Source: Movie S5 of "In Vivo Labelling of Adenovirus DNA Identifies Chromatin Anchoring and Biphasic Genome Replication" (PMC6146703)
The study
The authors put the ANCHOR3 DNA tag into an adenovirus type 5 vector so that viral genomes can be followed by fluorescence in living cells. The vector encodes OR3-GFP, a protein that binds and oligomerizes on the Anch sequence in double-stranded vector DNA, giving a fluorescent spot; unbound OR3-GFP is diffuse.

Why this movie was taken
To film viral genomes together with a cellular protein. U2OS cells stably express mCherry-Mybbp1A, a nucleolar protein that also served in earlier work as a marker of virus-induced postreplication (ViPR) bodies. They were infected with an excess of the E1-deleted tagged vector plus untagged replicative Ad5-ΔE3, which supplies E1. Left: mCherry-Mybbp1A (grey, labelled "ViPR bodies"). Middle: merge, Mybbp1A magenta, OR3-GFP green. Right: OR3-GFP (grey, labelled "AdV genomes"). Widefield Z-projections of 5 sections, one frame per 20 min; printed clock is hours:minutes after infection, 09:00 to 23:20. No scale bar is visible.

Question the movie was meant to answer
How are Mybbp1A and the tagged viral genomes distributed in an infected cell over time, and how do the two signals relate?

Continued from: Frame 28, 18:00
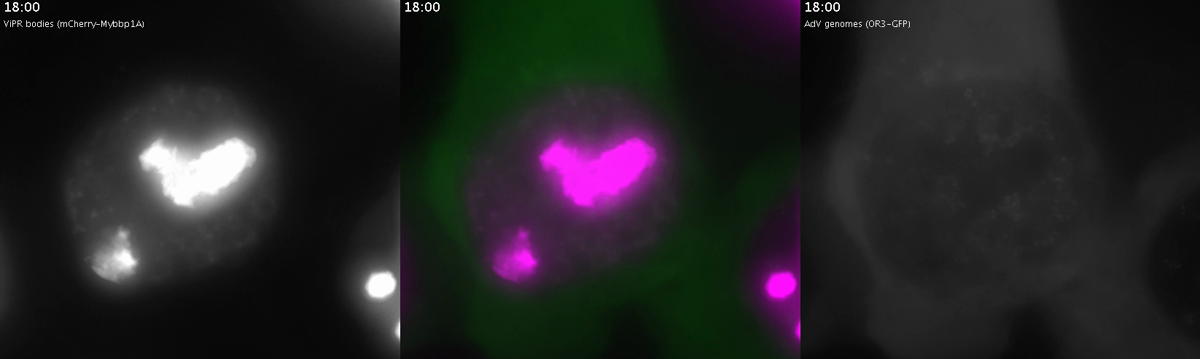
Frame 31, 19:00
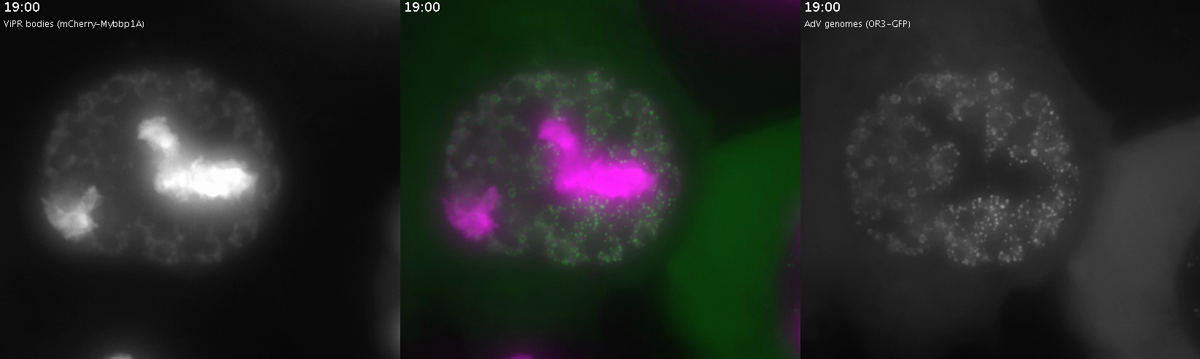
The infected nucleus has now almost certainly entered extensive viral DNA replication. A cluster of OR3-GFP spots brightens beside the large nucleolus by 18:20, then spots multiply through the nucleus by 18:40 and sharpen into some two hundred resolvable dots and small rings by 19:00, about three times the 18:00 count. The reporter had been abundant for hours with only sparse, dim specks, which favours newly made double-stranded vector DNA over late labelling of incoming genomes, though increased import could contribute. The cytoplasmic haze fades as they brighten, suggesting the soluble pool is being recruited onto DNA.

Genomes stay out of the nucleoli, leaving dark gaps there. Nucleoplasmic Mybbp1A grows from specks and rings into a mesh, probably forming ViPR bodies. Its strands now follow many of the same contours as the genomes, unlike at 18:00, although the projection cannot settle exact overlap. Meanwhile both nucleoli dim and fray, supporting Mybbp1A release, but the large one retains most of its signal. The nucleus also rotates by roughly 30°, carrying both along.

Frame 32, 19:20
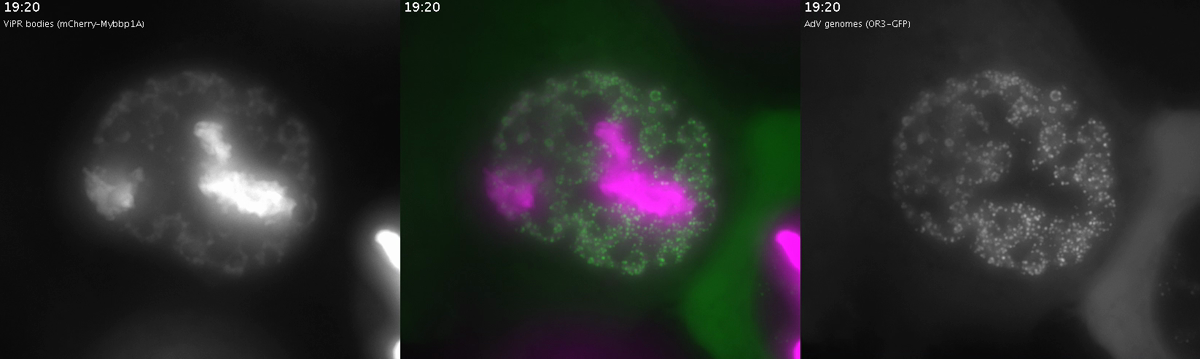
The infected nucleus keeps accumulating vector genomes, and it also starts to pack them into groups. OR3-GFP spots brighten and crowd into lobed clusters around the nucleoli and near the nuclear edge, with dark gaps between. This fits continued replication, though further reporter recruitment would also brighten existing genomes. The Mybbp1A mesh and rings persist in the same peripheral regions as the genome clusters without brightening clearly. That persistence strengthens the case for ViPR bodies, but their exact overlap remains unresolved.

The nucleoli continue to loosen unevenly. The smaller one becomes paler and more frayed, and the large one's arm thins and dims but stays joined by a faint neck, while the base remains bright, so much Mybbp1A is still nucleolar.

The nucleus turns about 15°, carrying both nucleoli round together. It also moves toward its neighbour while that cell's nucleolus approaches from the opposite side, which drift cannot explain. The neighbour's reporter-filled cytoplasm is squeezed into a narrow band between them; its nucleus remains dark with only faint specks, so it probably lags in infection.

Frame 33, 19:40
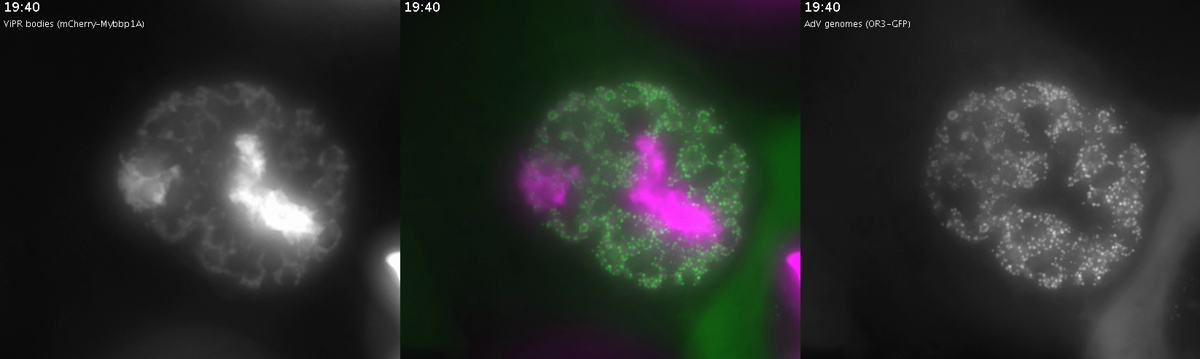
The infected nucleus is organising its viral compartments further, in genomes and Mybbp1A together. Nuclear OR3-GFP rises by about a quarter and its spots look coarser, gathering into rosettes and lobed groups, as expected if vector genomes accumulate around local replication sites. Spot number has stopped rising, probably because they now crowd together. The cytoplasmic haze keeps fading.

The Mybbp1A mesh, already traceable at 19:20, sharpens into thin, linked rings and arcs with dark interiors, including a closed loop at the tip of the large nucleolus. Continued release from the nucleoli could supply this, though better focus would also sharpen it. The persistence of the rings supports developing ViPR bodies. Their contours and those of the genome groups match more closely than at 19:20, but at least one rosette beside the V's arm has only weak Mybbp1A, so the signals don't simply coincide.

Genomes still avoid the nucleoli. The smaller one remains pale and frayed; the large one's base keeps a saturated core, and its arm stays joined through a hazy neck. The nucleus turns roughly 10°, and moves sideways farther than its neighbour's nucleolus, so drift explains only part of that.

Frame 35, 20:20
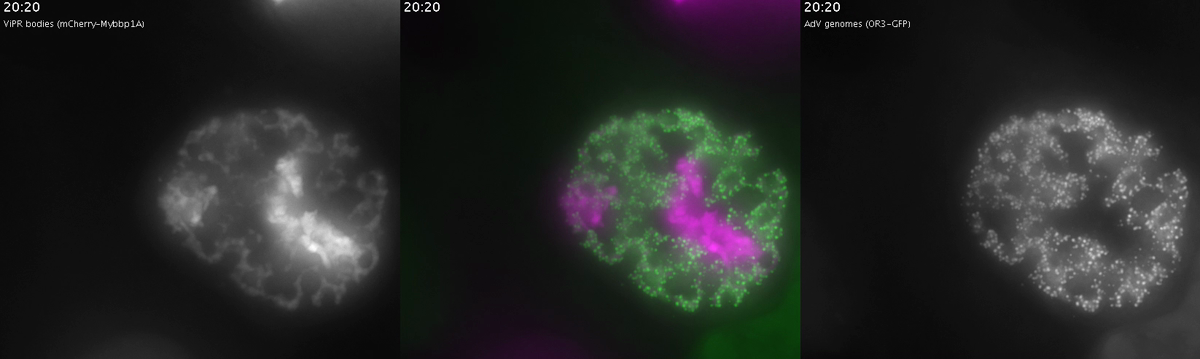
The infected nucleus is now releasing Mybbp1A from its last stronghold, the large nucleolus. At 20:00 the saturated base opens around a dim centre, and by 20:20 nearly all of it has dimmed into coarse strands with one small bright patch. Focus loss is unlikely, because the strands are sharp. Some of the departing protein probably feeds the mesh, whose strands look slightly thicker, but total Mybbp1A over the nucleus falls by at least a tenth, so part may be degraded, bleached or lost from the nucleus.

The mesh itself is stable: the loop at the nucleolar tip and the forked arcs at the nuclear edge keep their shapes and places. Such anchored compartments support the ViPR-body reading.

Nuclear OR3-GFP rises by about another tenth to 20:00 and then levels off, and its spots follow the mesh's contours closely. Genome accumulation may be slowing, or the soluble reporter may be running out, since the cytoplasmic haze has fallen to about half its 18:00 level. Genomes still avoid the large nucleolus, so it remains a barrier even as it loses Mybbp1A.

Rotation has paused. The nucleus shifts mainly before 20:00, and drift probably explains much of that, since neighbours shift broadly the same way.

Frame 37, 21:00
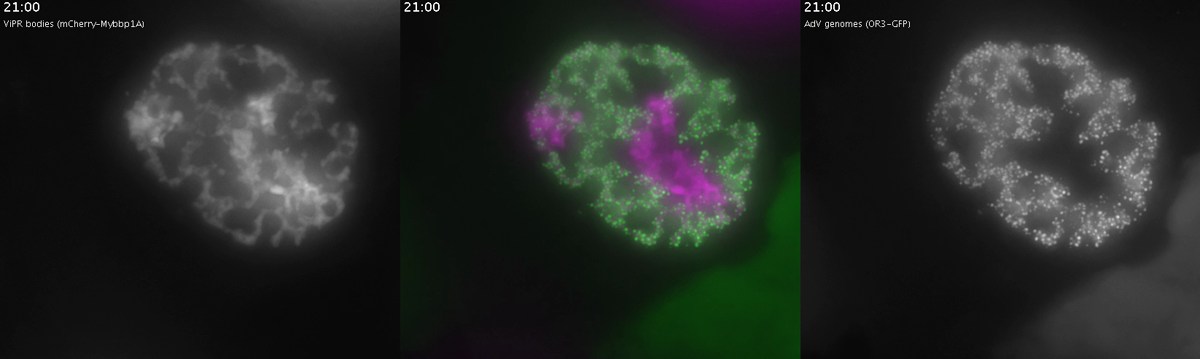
The infected nucleus keeps shifting Mybbp1A from its nucleoli into the virus-induced mesh. The large nucleolus dims further and unevenly: its base frays into strands that run into the surrounding rings, its left arm breaks into patches joined only by haze, and one small bright patch survives. Peripheral mesh strands look brighter and thicker over the same interval, which supports redistribution better than bleaching or degradation alone, although focus may contribute. Familiar rings and forked arcs persist, consistent with stable ViPR bodies.

Vector genomes fill lobes bordered or overlapped by this mesh and still avoid the nucleolar region. Some nucleolar barrier therefore outlasts much of its Mybbp1A. OR3-GFP spots do not clearly multiply, so replication may have slowed, or crowding may hide new genomes.

Before 20:40 the nucleus moves opposite to one neighbour's nucleolus, so drift alone cannot explain it; later both shift the same way. Another neighbour's reporter-rich cytoplasm comes further into view, still smooth and diffuse.

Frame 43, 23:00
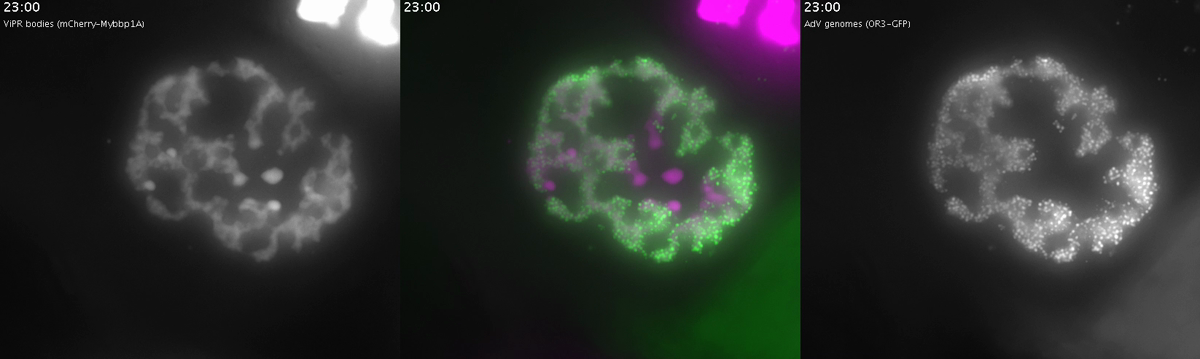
The infected nucleus nearly finishes dismantling its nucleoli, leaving small rounded remnants of Mybbp1A. The large nucleolus breaks into linked knots by 22:00; these shrink, and a thread still joining two at 22:40 is gone by 23:00. This resembles a viscous condensate losing material and pinching into droplets, probably as rRNA synthesis fails, though that isn't measured. The smaller nucleolus ends as a few dots. Another cell's saturated nucleoli come into view at 22:40–23:00, so Mybbp1A loss is not field-wide; a few bright, often paired OR3-GFP spots lie beside them, so that cell may carry vector genomes too, at an earlier stage.

The nucleoplasmic Mybbp1A mesh thickens and smooths but does not brighten, and total nuclear Mybbp1A falls by roughly a tenth, so some released protein may be dispersed, degraded or bleached.

OR3-GFP spots crowd and brighten, mostly on the side where the nucleolar base lay, suggesting local genome accumulation and weakening my 21:00 idea that replication had slowed. Mesh and genomes follow much the same lobes and holes, supporting ViPR bodies as genome stores. Yet most of the vacated nucleolar space stays genome-free; the few spots over the old arm may lie above or below it.

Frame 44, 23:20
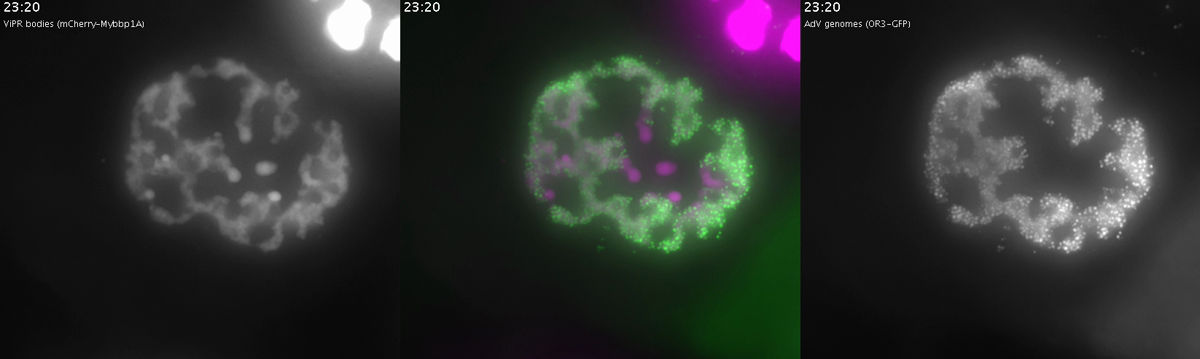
The infected nucleus holds its late viral layout through this last interval and mainly turns. Its genome lobes, Mybbp1A mesh and nucleolar remnants swing round together by about 7–8°, so they are probably held in a shared nuclear framework. Another cell's nucleoli move the opposite way, which rules out drift alone.

Released Mybbp1A neither brightens nor spreads visibly. The remnants persist as smooth droplets, the central one relaxing from a teardrop to an oval, as a viscous condensate would, so disassembly has slowed.

OR3-GFP spots stay dense without clearly multiplying, and genomes still avoid the remnants and most of the vacated space. The few spots over the old arm dim while the droplet beside them does not, supporting a different height.

Overall, Mybbp1A leaves nucleoli as genomes multiply, then forms a smooth mesh whose contours the discrete genome spots closely follow. The cells around it differ. One still shows saturated nucleoli with only a few bright, partly paired OR3-GFP spots beside them and little diffuse reporter; another has abundant diffuse reporter, but its nucleus is out of view.

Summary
Adenovirus turns this nucleus from a host layout into a viral one. At 09:00 Mybbp1A fills compact nucleoli and no diffuse OR3-GFP is detectable. From about 11:00 diffuse reporter builds up, mostly in the cytoplasm, so vector DNA is probably being expressed while the nucleoli only deform and travel with the moving, turning nucleus. From 13:40 about ten to twenty faint intranuclear OR3-GFP specks, probably the first labelled genomes, persist for hours. From 16:40 Mybbp1A specks appear in the nucleoplasm and the nucleolar margins fray. OR3-GFP specks more than double from 17:20 to 18:00, then bright foci multiply to about two hundred by 19:00 as the cytoplasmic haze fades. This most likely reflects DNA replication, presumably supported by E1 from the untagged virus, plus recruitment of reporter onto new genomes. Mybbp1A forms small rings from 18:00 and a mesh by 19:00, probably ViPR bodies. The large nucleolus empties from 20:00 and breaks into knots by 22:00, leaving small droplets by 23:00. By 23:20 dense genome spots and the Mybbp1A mesh occupy the same lobes, while the remnants stay largely genome-free.

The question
Largely answered for this one cell. Mybbp1A is nucleolar through 16:20, is split between fraying nucleoli and a faint ring-like mesh at 19:20, and is mainly in a thick mesh plus droplets at 23:20. Genomes go from undetectable to sparse specks at 13:40, numerous discrete spots at 19:20 and crowded lobes at 23:20. Outside the nucleoli the two signals come to share a pattern: their local correlation is weak at 18:00, about 0.5–0.7 at 19:00 and about 0.8 from 21:00, against near zero when one image is shifted. They still differ in texture, spots against a smooth mesh, and genomes avoid Mybbp1A-rich nucleoli and remnants. Widefield projection cannot settle whether they coincide or adjoin. In fixed cells, ViPR bodies contain replicated DNA and Mybbp1A and are ringed by the viral DNA-binding protein DBP [PMC11448090], which is not labelled here, so ViPR identity and replication are inferred. Nucleolar saturation prevents full accounting; after 20:40, unsaturated nuclear Mybbp1A falls by some 10–15%, so loss or bleaching accompanies redistribution.

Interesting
1. A few likely genomes sit in the nucleus for about three hours before Mybbp1A specks appear (16:40), and bright foci come later still (18:20). Release could follow an early viral protein, falling rRNA synthesis, or replication already under way. In the companion USP7 movie, replication centres enlarge while genomes are still dim specks, so OR3-GFP brightening may lag replication. The order of visible events is clear, the cause a guess. Test with EdU pulses, nascent rRNA labelling and a replication inhibitor.

2. Much of the vacated nucleolar space stays genome-free to 23:20, as do rounded holes elsewhere in the mesh. Remaining nucleolar material, host chromatin or replication centres, which genomes surround in the companion movie, could occupy them, so Mybbp1A itself may not be the barrier. The gap is clear, but its cause is a guess. Test with confocal staining for DNA, fibrillarin, NPM1 and DBP.

3. A neighbour has abundant diffuse OR3-GFP at 19:20 and a few nuclear specks since 16:20, yet compact, saturated nucleoli. Reporter expression and a few genomes may therefore not disrupt nucleoli; the cell may lack the E1-supplying virus or simply lag. Confidence is moderate for the contrast, low for the cause. Test by staining for E1A and DBP, and by infecting with vector alone.

